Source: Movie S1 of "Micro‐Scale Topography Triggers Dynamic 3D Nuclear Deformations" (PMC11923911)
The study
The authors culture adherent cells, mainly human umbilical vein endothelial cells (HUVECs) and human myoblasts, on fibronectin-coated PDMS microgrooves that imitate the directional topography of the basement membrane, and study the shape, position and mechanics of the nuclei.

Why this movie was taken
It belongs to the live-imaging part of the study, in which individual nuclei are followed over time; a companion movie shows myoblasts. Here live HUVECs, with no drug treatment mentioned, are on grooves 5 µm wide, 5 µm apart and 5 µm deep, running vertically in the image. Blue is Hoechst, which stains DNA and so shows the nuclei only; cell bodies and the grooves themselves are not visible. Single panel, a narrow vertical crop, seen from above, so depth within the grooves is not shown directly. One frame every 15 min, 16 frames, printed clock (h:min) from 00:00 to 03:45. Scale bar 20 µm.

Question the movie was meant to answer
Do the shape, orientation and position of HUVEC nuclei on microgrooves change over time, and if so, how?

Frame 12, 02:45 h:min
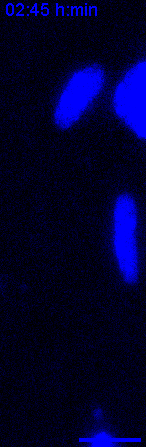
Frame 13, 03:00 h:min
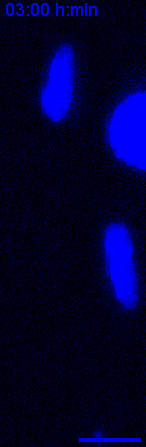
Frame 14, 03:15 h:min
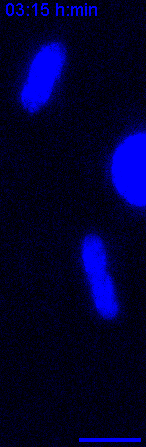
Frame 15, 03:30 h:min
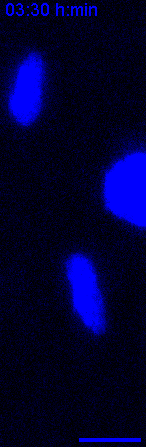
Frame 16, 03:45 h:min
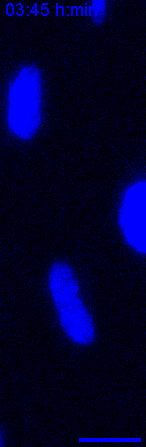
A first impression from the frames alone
Two nuclei cross ridges in the same direction with mirror-image tilts: each tilt follows the nucleus's own travel direction, with the rear leaving the groove first. Seen: between 03:00 and 03:30 both nuclei move sideways to the same side, about 10 µm or more each, but tilt in opposite senses. In each the end that trails along the groove lies furthest toward the new groove, so the long axis is not aligned with the net path. The fast nucleus (frames 8-10), crossing to the other side, shows the same geometry. Inference: a common shear, drift or sideways field would tilt both the same way, and a front-led pull into a new groove would tilt each along its path. The pattern instead suggests that the front end stays wedged in the old groove as a pivot while the wider, shallower rear swings free, or that rear actomyosin lifts it. This goes beyond the notes' rear-first sequence because the mirrored tilts act as an internal control. Limits: three nuclei, and the rod's direction reversed briefly around its first crossing.

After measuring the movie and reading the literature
Nuclei leave grooves one end first
Two cell nuclei leaving their grooves toward the same side do lean in opposite directions because one end of each comes out first, and across seven such exits it is the trailing end in five or six depending on how travel is defined, too few to show that this is a rule.

Endothelial nuclei on these grooves alternate between lying inside a groove as narrow rods and climbing out across a ridge. The first reader saw two nuclei cross to the same side with mirror-image tilts, and proposed that the rear leaves first while the front stays wedged.

What could not be tested comes first. The view is projected and saturated, so depth is unknown; there is no polarity marker, and no drug movie. The mechanism is therefore untested.

The tilts are real in both nuclei, in 5 of 5 frames. Groove positions did not shift and the vertical steps of the two nuclei were uncorrelated, so drift or shear is not the cause. The rod's area jumped from 149 to 214 µm² in one frame, as expected on leaving the groove.

The premise that the rod was travelling up is wrong for the crossing itself. It had climbed for over an hour, but moved down 8.7 µm over frames 10-12, just as its lower end swung out, and ended 11 µm lower. By current motion it is front-first; only by earlier travel is it rear-first. The mirror pair is thus not a clean internal control.

I then asked, for 7 crossings by 6 nuclei in 4 movies, which end left its groove position first (rod row replaced from a check because its automatic track jumped to its neighbour). In 6 of 7, one end moved at least twice as far as the other, so exit is usually one end at a time. The trailing end led in 5 of 7 by current motion (p = 0.23) and 6 of 7 by earlier travel (p = 0.06). This corrects my earlier tally of 4 of 7 and goes against a plain coin toss, without excluding it. One setting still gives 4 of 7. Movie 3 frames 25-28 is front-first by every definition, so there is no strict rule.

A fixed front pivot is unlikely: the anchored end is sometimes the rear, and both ends of the waisted nucleus advance later. Blebbistatin lowers the caged fraction in the paper, which does not favour a simple myosin lift. My alternative, that a local protrusion picks the end, fits one Movie 3 crossing, but an upper-left protrusion in the other did not make the upper end go further, so it too is unproven.

Fig. 3A prints these nuclei as uncaging, tilted; the authors discard tilt sign and say exit was not specifically addressed. Supplementary images could not be displayed. What is new is only a possible rear-first leaning, worth scoring in the authors' large set of tracked nuclei.

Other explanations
1. Rear-first exit as a real bias, any mechanism: about 30%. For: 5 of 7 by current motion, 6 of 7 by prior travel. Against: neither count is beyond chance; Movie 3 frames 25-28 is front-first by every definition used; the rod is rear-first only by its earlier travel; the myoblast turns front-first under one setting (8 px, last step), giving 4 of 7.

2. Front wedged as pivot, or rear lifted by actomyosin: about 10%. For: one end barely moves at onset in 6 of 7. Against: the anchored end is the rear in Movie 3 frames 25-28 (and in the rod, by its current motion); after frame 13 both ends of the waisted nucleus advance (24 and 20, 13 and 13, 18 and 14 px). Blebbistatin lowers the caged fraction (Fig. 5D), the opposite of what losing a myosin lift alone predicts, though entry is affected too.

3. Local protrusion selects the end: about 25%, overlaps the best explanation. For: Movie 3 frames 24-27, protrusion below, lower end exits. Against: Movie 3 early crossing; Movie 4 inconclusive.

4. Shared drift or shear: about 2%.

5. Segmentation artefact: about 1%.

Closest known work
PMC11923911 (source; opened): shows these nuclei tilted and uncaging and reports that exit follows a protrusion. Left as new: counting which end leaves first, and only as an unproven leaning (5 or 6 of 7). PMC11338266 (opened, passages): nuclei moving end-on through hydrogel channels are pulled from the front and, in tight channels, pushed from the rear; same force question, but no sideways ridge crossing or tilt. PMC6527386 and PMC9376816 were seen as abstracts only, not opened. Five searches found no report of tilt sign against travel direction.

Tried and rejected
My own first tally of 4 of 7, based on tilt sign, was replaced by the end-displacement test. A check's printed totals are not used as they stand because of the rod mislink. Stage drift and threshold artefact rejected. Background profile gave no clean 31 px groove signal, so caged positions were used. Membrane-height predictor: inconclusive in 2 of 3. Two early main-movie crossings were left out of the count: the frame 1-3 nucleus is tilted only in its first frame, and the upper-left nucleus's track jumped to a neighbour in frame 5; the latter scored against rear-first in its one usable step. Per-step signs against rear-first also occur in the Movie 2 myoblast (1 step), Movie 3 early (1) and Movie 3 late (2).

